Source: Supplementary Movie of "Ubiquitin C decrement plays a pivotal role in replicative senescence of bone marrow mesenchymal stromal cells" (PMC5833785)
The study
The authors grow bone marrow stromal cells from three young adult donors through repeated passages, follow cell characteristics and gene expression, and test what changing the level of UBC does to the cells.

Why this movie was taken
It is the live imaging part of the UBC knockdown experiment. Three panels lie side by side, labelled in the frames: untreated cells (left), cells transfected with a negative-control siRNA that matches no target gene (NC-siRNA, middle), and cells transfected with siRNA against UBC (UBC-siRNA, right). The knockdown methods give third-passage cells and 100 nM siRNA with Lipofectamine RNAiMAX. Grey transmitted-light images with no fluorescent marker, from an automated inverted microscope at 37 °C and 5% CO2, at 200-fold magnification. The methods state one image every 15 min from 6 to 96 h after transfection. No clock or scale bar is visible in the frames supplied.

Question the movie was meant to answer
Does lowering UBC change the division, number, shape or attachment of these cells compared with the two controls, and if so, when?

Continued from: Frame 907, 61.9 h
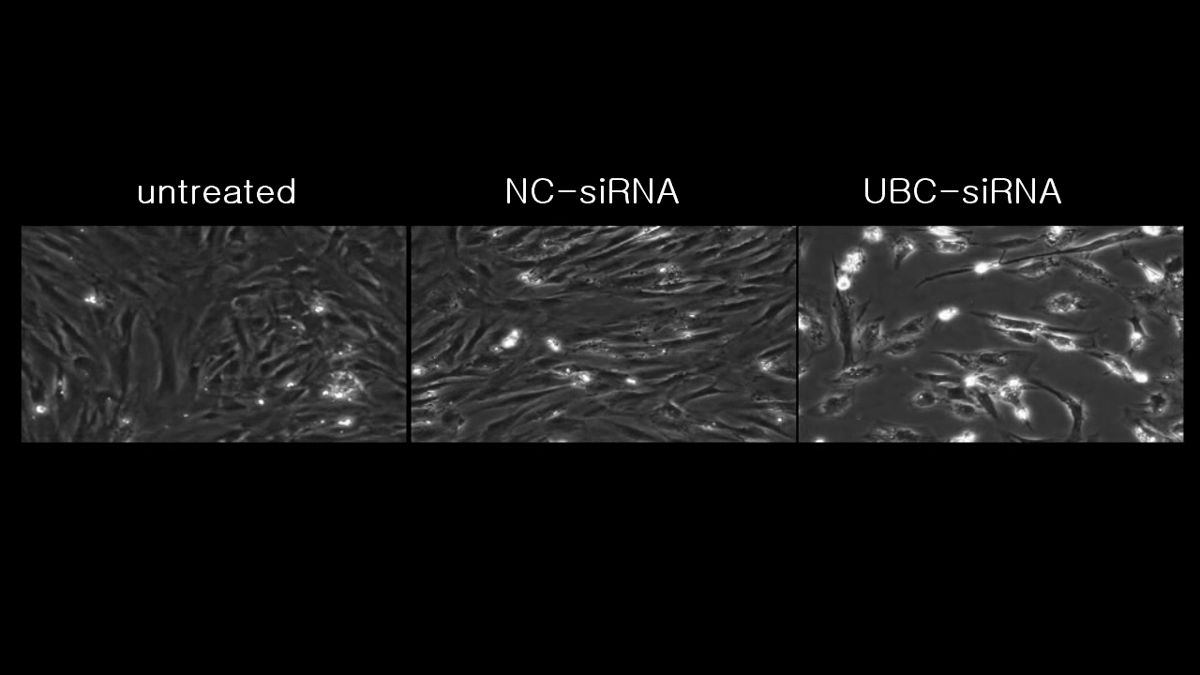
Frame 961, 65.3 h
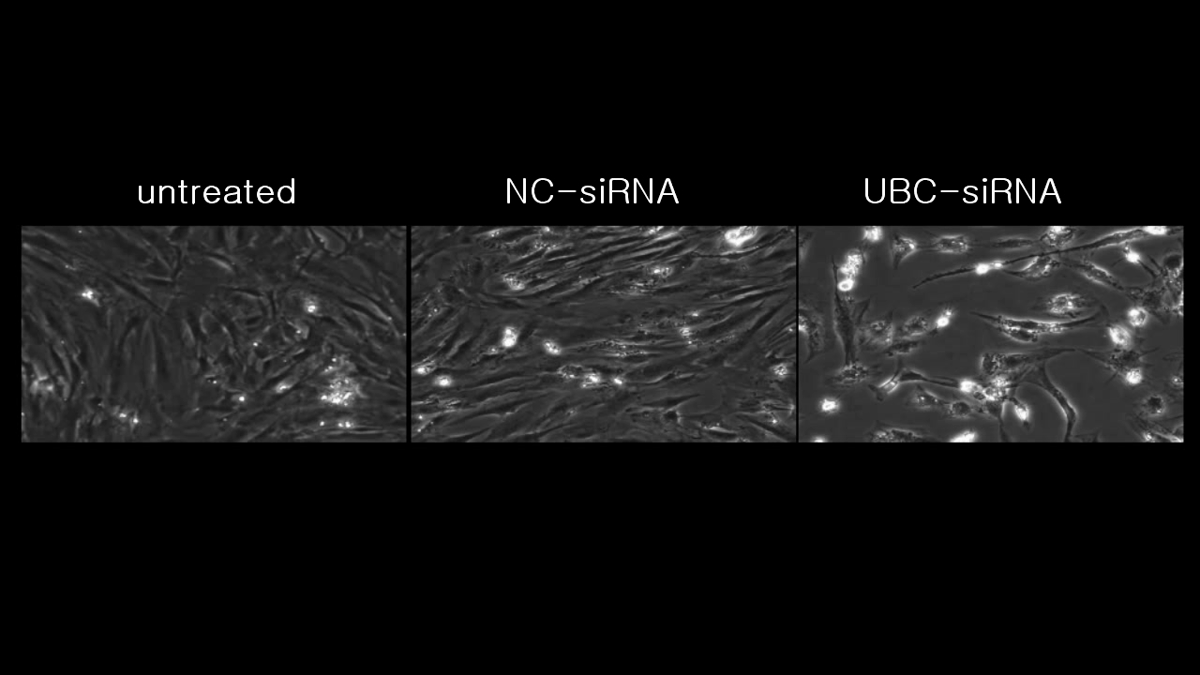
UBC-siRNA cells are now separating into those that lose their anchorage and those that regain it. At the right, one cell's broad upper lamella narrows at 63 h and is gone by 63.6 h. Its body then gathers into a lumpy, bright ball that stays rounded to 65.3 h. Adhesions probably failed under cortical contraction, though mitosis or death cannot yet be excluded. The cell that had crawled in and flattened beside the central cells by 61.9 h lets go of its left-hand tether and moves right as a compact oval, so the same cell repeats its rear detachment.

The right-hand neighbour shortens, then flattens from about 63.6 h into a dark, spiky cell that extends a process leftward, so its narrowing was not a terminal loss of anchorage. The bright knob remains as a separate rounded body, probably an adjoining cell or possibly a shed fragment. At the lower left, a granular, flatter cell becomes a bright, rounded one between 64.5 and 64.7 h.

Both control sheets hold; a bright cell appearing at NC-siRNA's upper edge by 64.1 h could be dividing or dying.

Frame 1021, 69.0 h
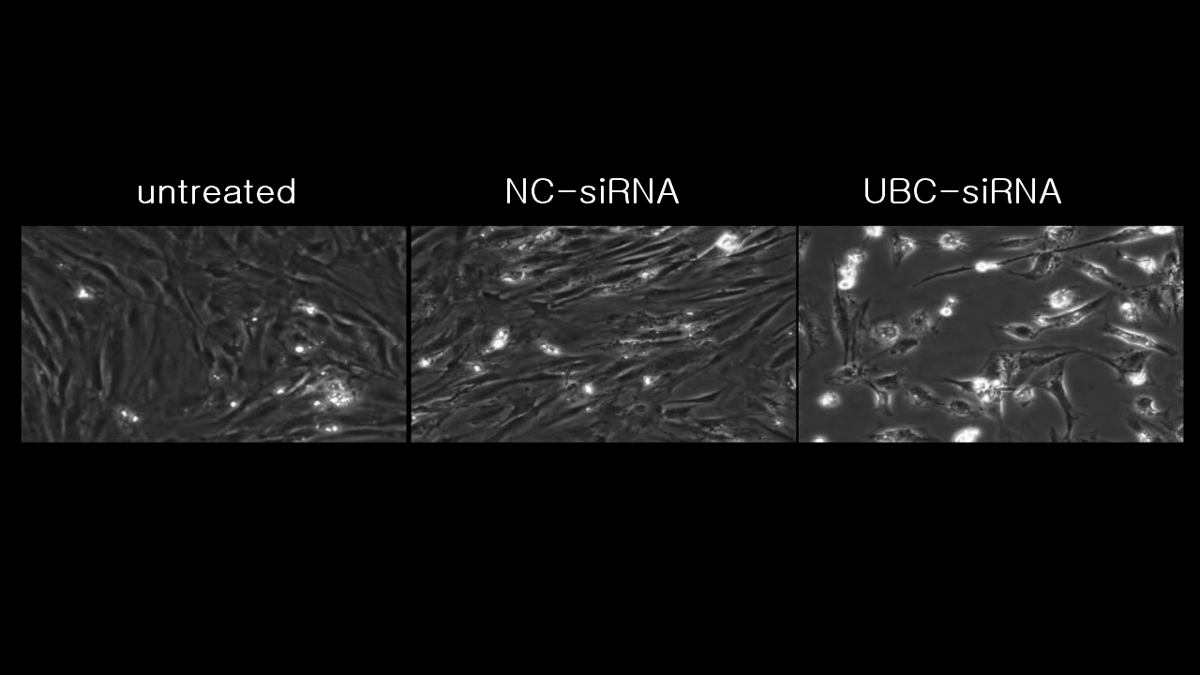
UBC-siRNA cells still take opposite courses: one regains full attachment while others contract. The compact oval that crawled here, not the ball that lost its lamella, pushes out points by 66.2 h, is a spindle by 67 h and lengthens further. I see no second daughter, and this is its second round of drawing in and spreading out, so a migrating cell rebuilding adhesions fits better than mitosis or death. The ball just above it, which lost its lamella near 63.6 h, stays compact and turns lumpier, favouring stress or death.

The long central spindle keeps its tapered right end forward while its left end releases into a bright knob and is drawn in, again suggesting rear detachment. Its granular neighbour, the cell whose vacuoles came and went earlier, rounds up after 67.7 h, leaving fine fibres on the substrate. Such fibres form both in mitosis and when interphase cells lose adhesion (PMC10165398), so mitosis, reversible contraction and death are all possible. The bright knob beneath the spiky cell becomes angular and appears joined to a long process, making a living cell likelier than a shed fragment.

Both control sheets hold. NC-siRNA's bright upper-edge cell persists, too long for ordinary mitosis.

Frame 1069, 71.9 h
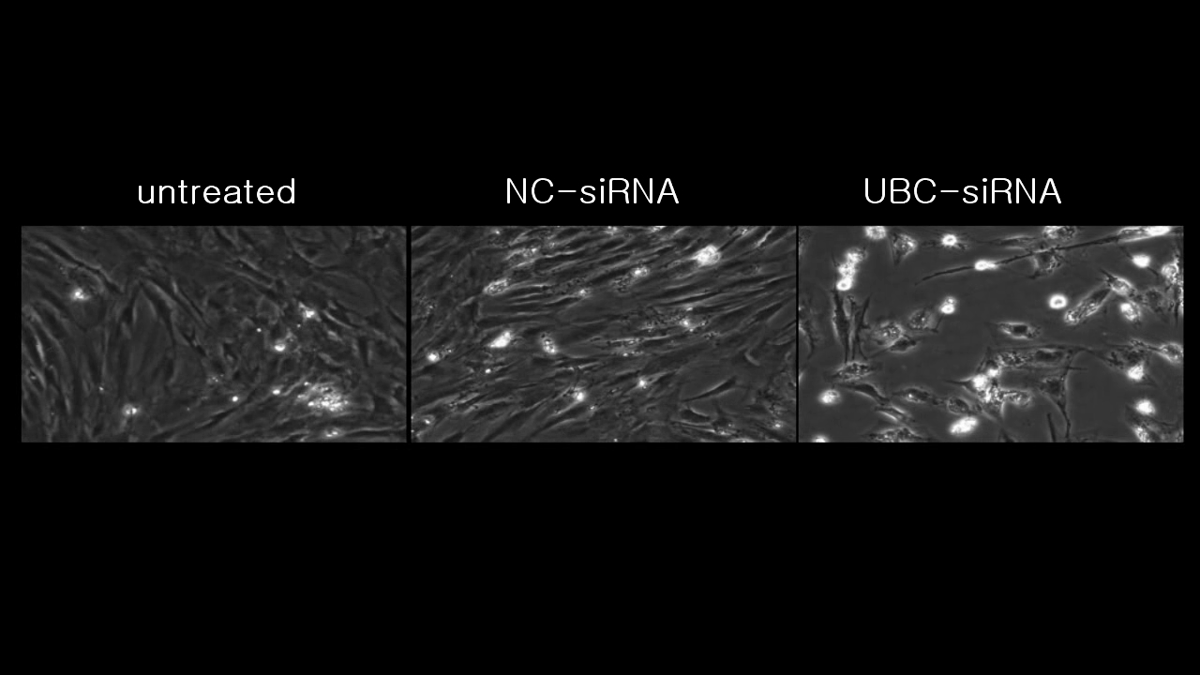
UBC-siRNA cells are holding the rounded state for hours, while untreated cells still pass through it quickly. The once-vacuolated granular cell that drew in after 67.7 h tightens into a smooth, bright ring by about 71 h and is still one, undivided, at 71.9 h. Loss of anchorage or a delayed mitosis, perhaps from slow cyclin destruction, could explain this; death is not yet evident. By contrast, one untreated cell draws in to a bright oval at 70.8 h, parts into two bright bodies by 71.2 h and has become two thin, aligned cells by 71.6 h. This is probably a completed division, so crowding has not stopped proliferation there entirely. I see no comparable event in NC-siRNA in this interval.

Other UBC-siRNA cells keep crawling. The respread spindle at the right heads outward, drawing its rear into a thin, trailing tether while its body grows compact, so contraction outpaces rear detachment. The central spindle shortens and thickens, meeting another shortening spindle at its tip. Farther down, a flat, granular cell becomes a bright ball between 70.9 and 71.4 h, too recently to call.

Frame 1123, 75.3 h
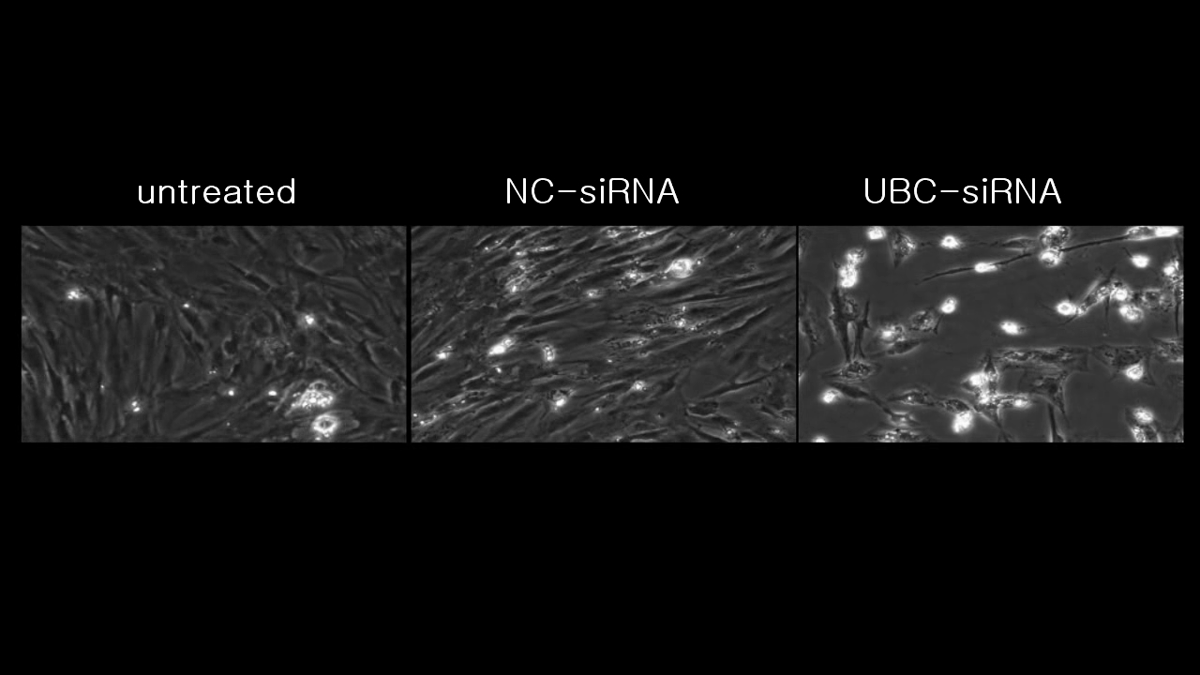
UBC-siRNA cells are rounding up faster than they respread, so anchorage is probably failing more widely. A granular, flattened cell near the long upper spindle becomes a smooth ball by 72.7 h. The granular, angular cell below the ring contracts into a bright ball within about 15 minutes of 73.6 h and stays compact to 75.3 h. A cell in the left-hand granular group brightens and gathers more gradually. The ring noted at 71.9 h stays a single ring to 75.3 h, only now touching the tip of its neighbour. After about five hours round without a cleavage furrow, lost anchorage is likelier than ordinary mitosis, though a mitotic delay is not excluded. The long granular cell beside it shortens into a spiky form.

In NC-siRNA, the large bright cell keeps a tapered left end attached and shifts that way, while a small bright knob on its other side closes in from 73 h along the line of a slender process. Rear retraction is likely, though neighbours could be carrying debris. A broad ringed cell forms in the untreated culture from 75.1 h and may be entering mitosis. Both control sheets hold.

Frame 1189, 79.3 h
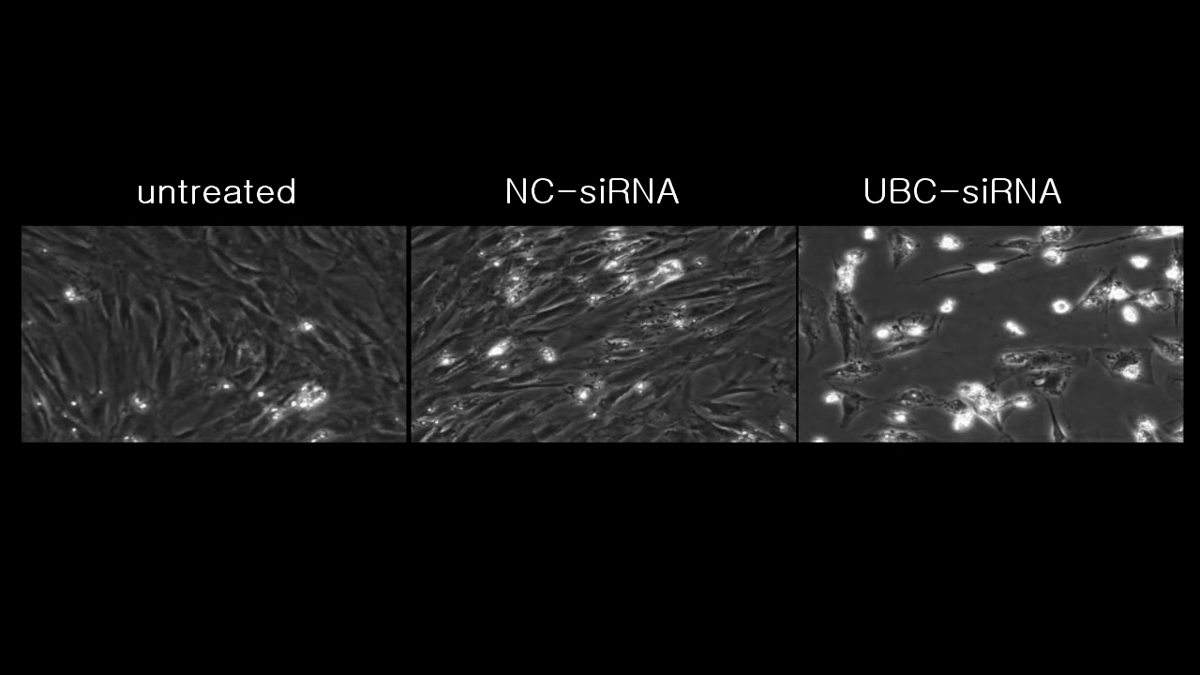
UBC-siRNA cells keep losing anchorage in the lower central cluster, where one granular cell still holds a pointed upper process at 76.6 h. The process shrinks by 77.3 h and is gone by 78 h, and the body slumps with its neighbours into a bright, granular mass. Local adhesion probably failed under actomyosin contraction; the mass could be dying cells, but no death marker confirms this. A cell at the lower left balls up by about 77.5 h and stays compact, while the left-hand granular cell gathers into a bright body beneath a thin, clearer veil, so its withdrawal is incomplete. The small tethered cell keeps its forked foothold.

The isolated oval cell narrows to a wedge from 77.3 h without respreading, more suggestive of shrinkage than division. At the right, broader, angular cells hold the substrate around bright bodies, so some attachment survives. One of these flat cells opens a clear, sharp-edged space beside its dark central region at 78.0 h that shrinks from about 79 h, probably a vacuole, so disturbed fluid handling is not confined to the first vacuolated cell.

Both control sheets hold. The untreated ringed cell becomes two bright bodies at 75.6 h and two dark, flattened cells by 75.8 to 76 h, and another splits near 76.6 h, so untreated cells still divide.

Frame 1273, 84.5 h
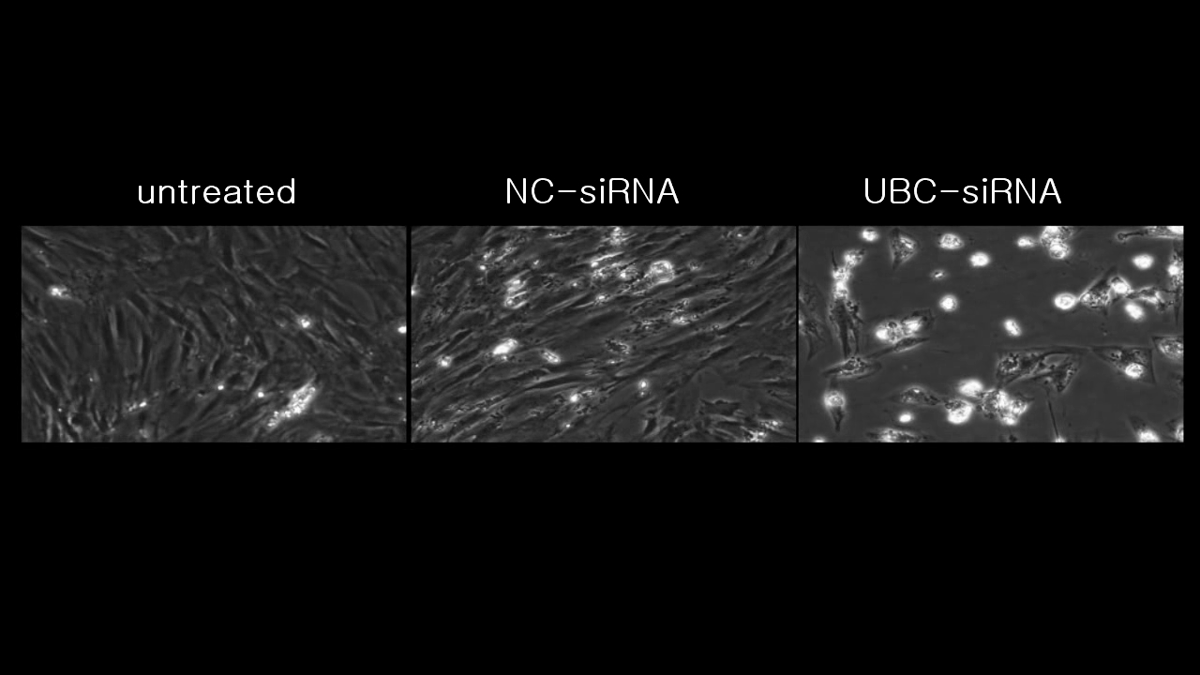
UBC-siRNA cells are now losing some of their last long anchors, and once these fail the cells round up quickly. The long upper spindle keeps its dark process stretched across bare substrate until 82.5 h. By 82.7 h the process has parted into two bright beads: the nearer is drawn into the compact body by about 83.3 h, while the farther stays behind on the substrate to 84.5 h. The process therefore snapped under tension, and only its near stump was retracted; mitosis would not leave such a severed remnant.

The small tethered cell loses its forked foothold between about 80 and 81 h and stays rounded to 84.5 h, while the isolated wedge-shaped cell also fails to respread. The lower cluster draws in its pointed supports and settles into granular, rounded bodies. Such lasting rounding favours injury or death over division, although detachment alone remains possible. The broad granular cell beside this cluster contracts yet keeps an angular, attached outline, so loss of anchorage is not universal.

Both control sheets hold, with bright material persisting among aligned, attached cells.

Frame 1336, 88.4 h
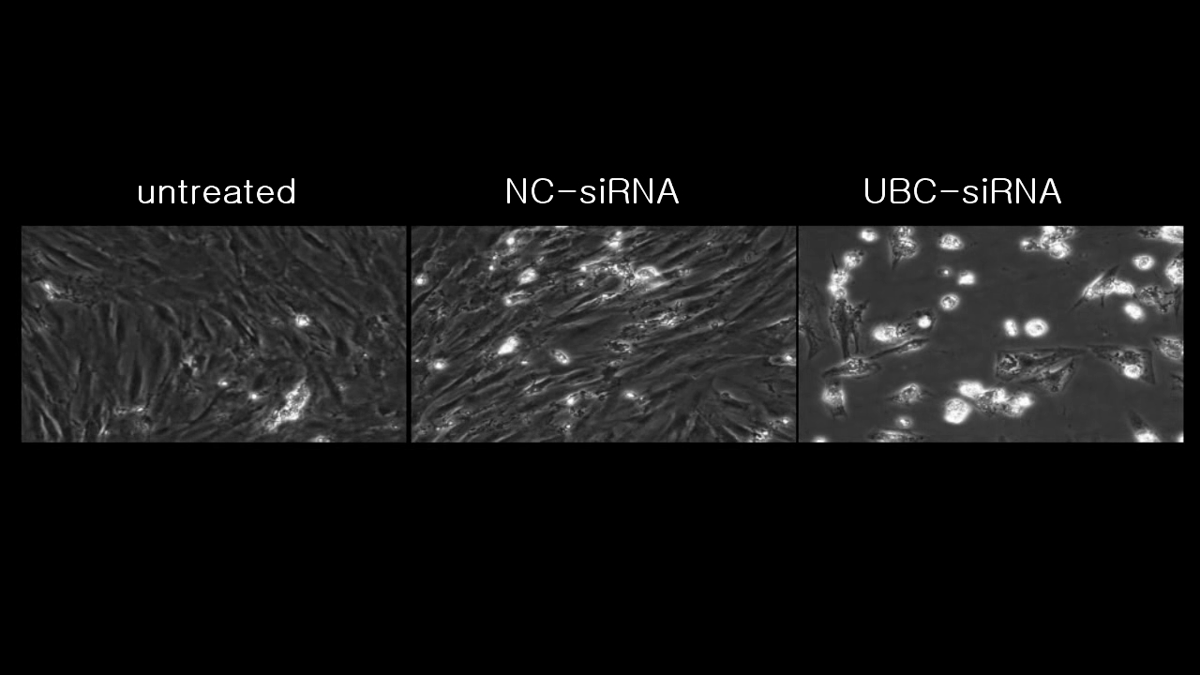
UBC-siRNA cells are now failing not only to stay spread but to stay in place. The round cell beside the right-hand angular group, which is the once-vacuolated cell that drew in near 68 to 70 h, loses its small point of contact by about 85.8 h, then shifts across bare substrate until it lies next to the isolated wedge-shaped cell at 88.4 h. It shows no leading front, so loose drifting or pull by an unseen tether is likelier than crawling. It has now been round for about 18 h without a cleavage furrow, which makes mitosis very unlikely, and it and the wedge-shaped cell are not daughters of one division.

In the lower cluster, a granular cell draws in its left-hand side and becomes a separate ball by 86.5 h, while its former neighbour to the left also contracts, so their contact has probably parted. Another round cell dims and turns lumpy from 87.1 h, possibly dying. A thin process below the broad angular cells vanishes by 85.1 h, yet these cells stay flat and narrow the opening between them, so adhesion persists locally.

Both control sheets hold.

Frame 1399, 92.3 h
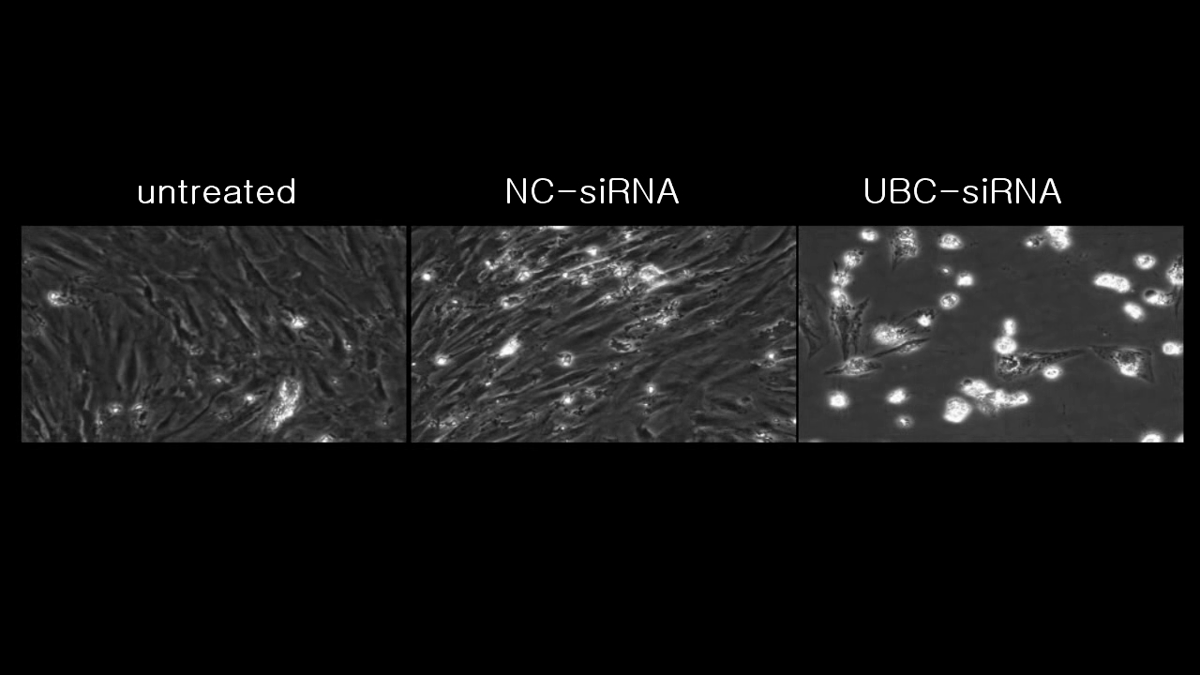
UBC-siRNA cells are now losing anchorage even where it had lasted, and several let go almost together. One of the flat, angular cells becomes a bright ball by 91.2 h, a granular cell at the right edge does so by 91.4 h, and an already contracted cell above gives up its long lower-left process by 91.6 h to become a smooth, bright bean. Its last adhesions probably gave way under sustained contraction. An attached cell at the opposite, lower-left side also contracts from about 91.6 h, so the failures are not confined to one group. Independent failure near a common threshold could explain this, as could a shared disturbance of already weak adhesions.

Another granular cell contracts by 89.1 h, partly spreads, then carries a dark, round bulge from about 90.6 h, perhaps a swollen bleb or vacuole, suggesting membrane or fluid-balance injury. The drifting round cell slips beneath its wedge-shaped neighbour and stops against an angular cell, still without a leading front.

Two connected angular cells remain spread. Both control sheets hold, so widespread rounding remains specific to UBC-siRNA in these fields.

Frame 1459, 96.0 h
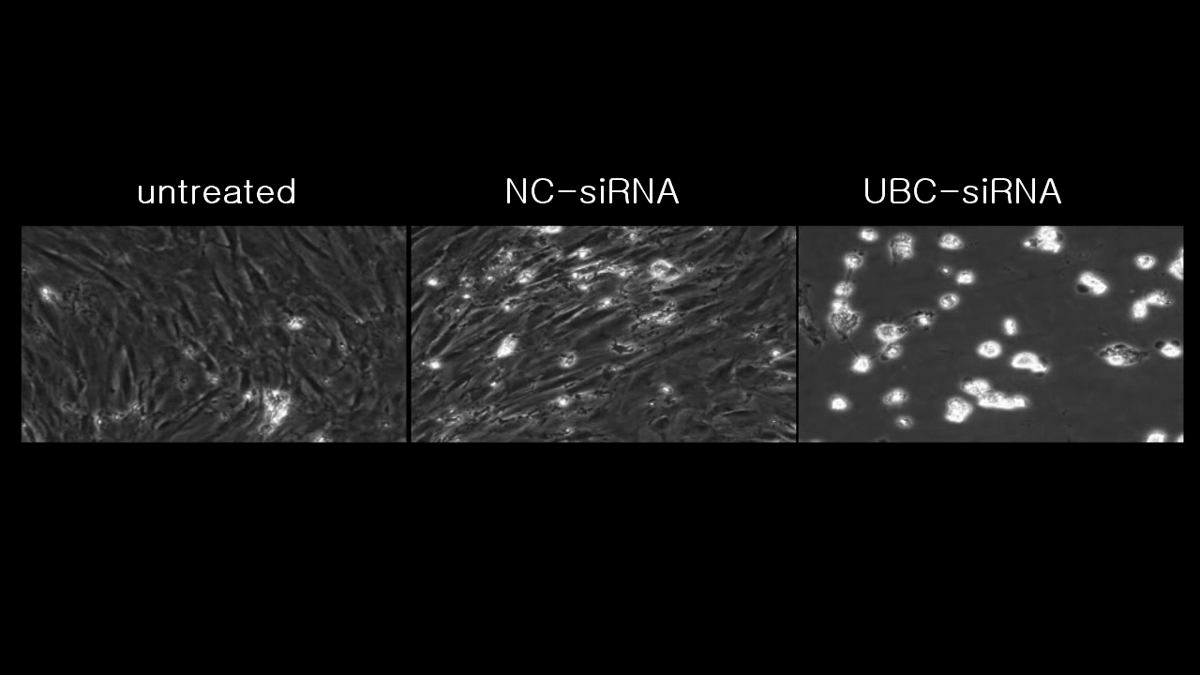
UBC-siRNA cells have now lost nearly all their spread attachment. Of the last two connected angular cells, the left one holds its tapered process until 94.1 h, blunts by 94.8 h, then becomes a bright dome against the rounded cell below by 95.4 h. Its partner withdraws its tip as this happens and shrinks to a granular lens by 96 h, so lost mutual tension may have helped. On the left side, the tall angular cells collapse into granular bodies; only a thin, flat remnant stays at that edge.

The bean-shaped cell contracts further and carries a dark, round bulge from about 95 h, as does the collapsed left cell by 96 h. Such swellings are probably large blebs where membrane parts from weakened cortex, favouring death over simple detachment, though no marker confirms it.

Both control sheets persist. In these fields, UBC knockdown first limits population growth, with no recognisable division after about 26.5 h, and then ends in mass rounding, although most rounded cells stay in view rather than float away. Ubiquitin shortage probably erodes protein turnover gradually, but how much fewer divisions and cell loss each contribute cannot be measured from one field.

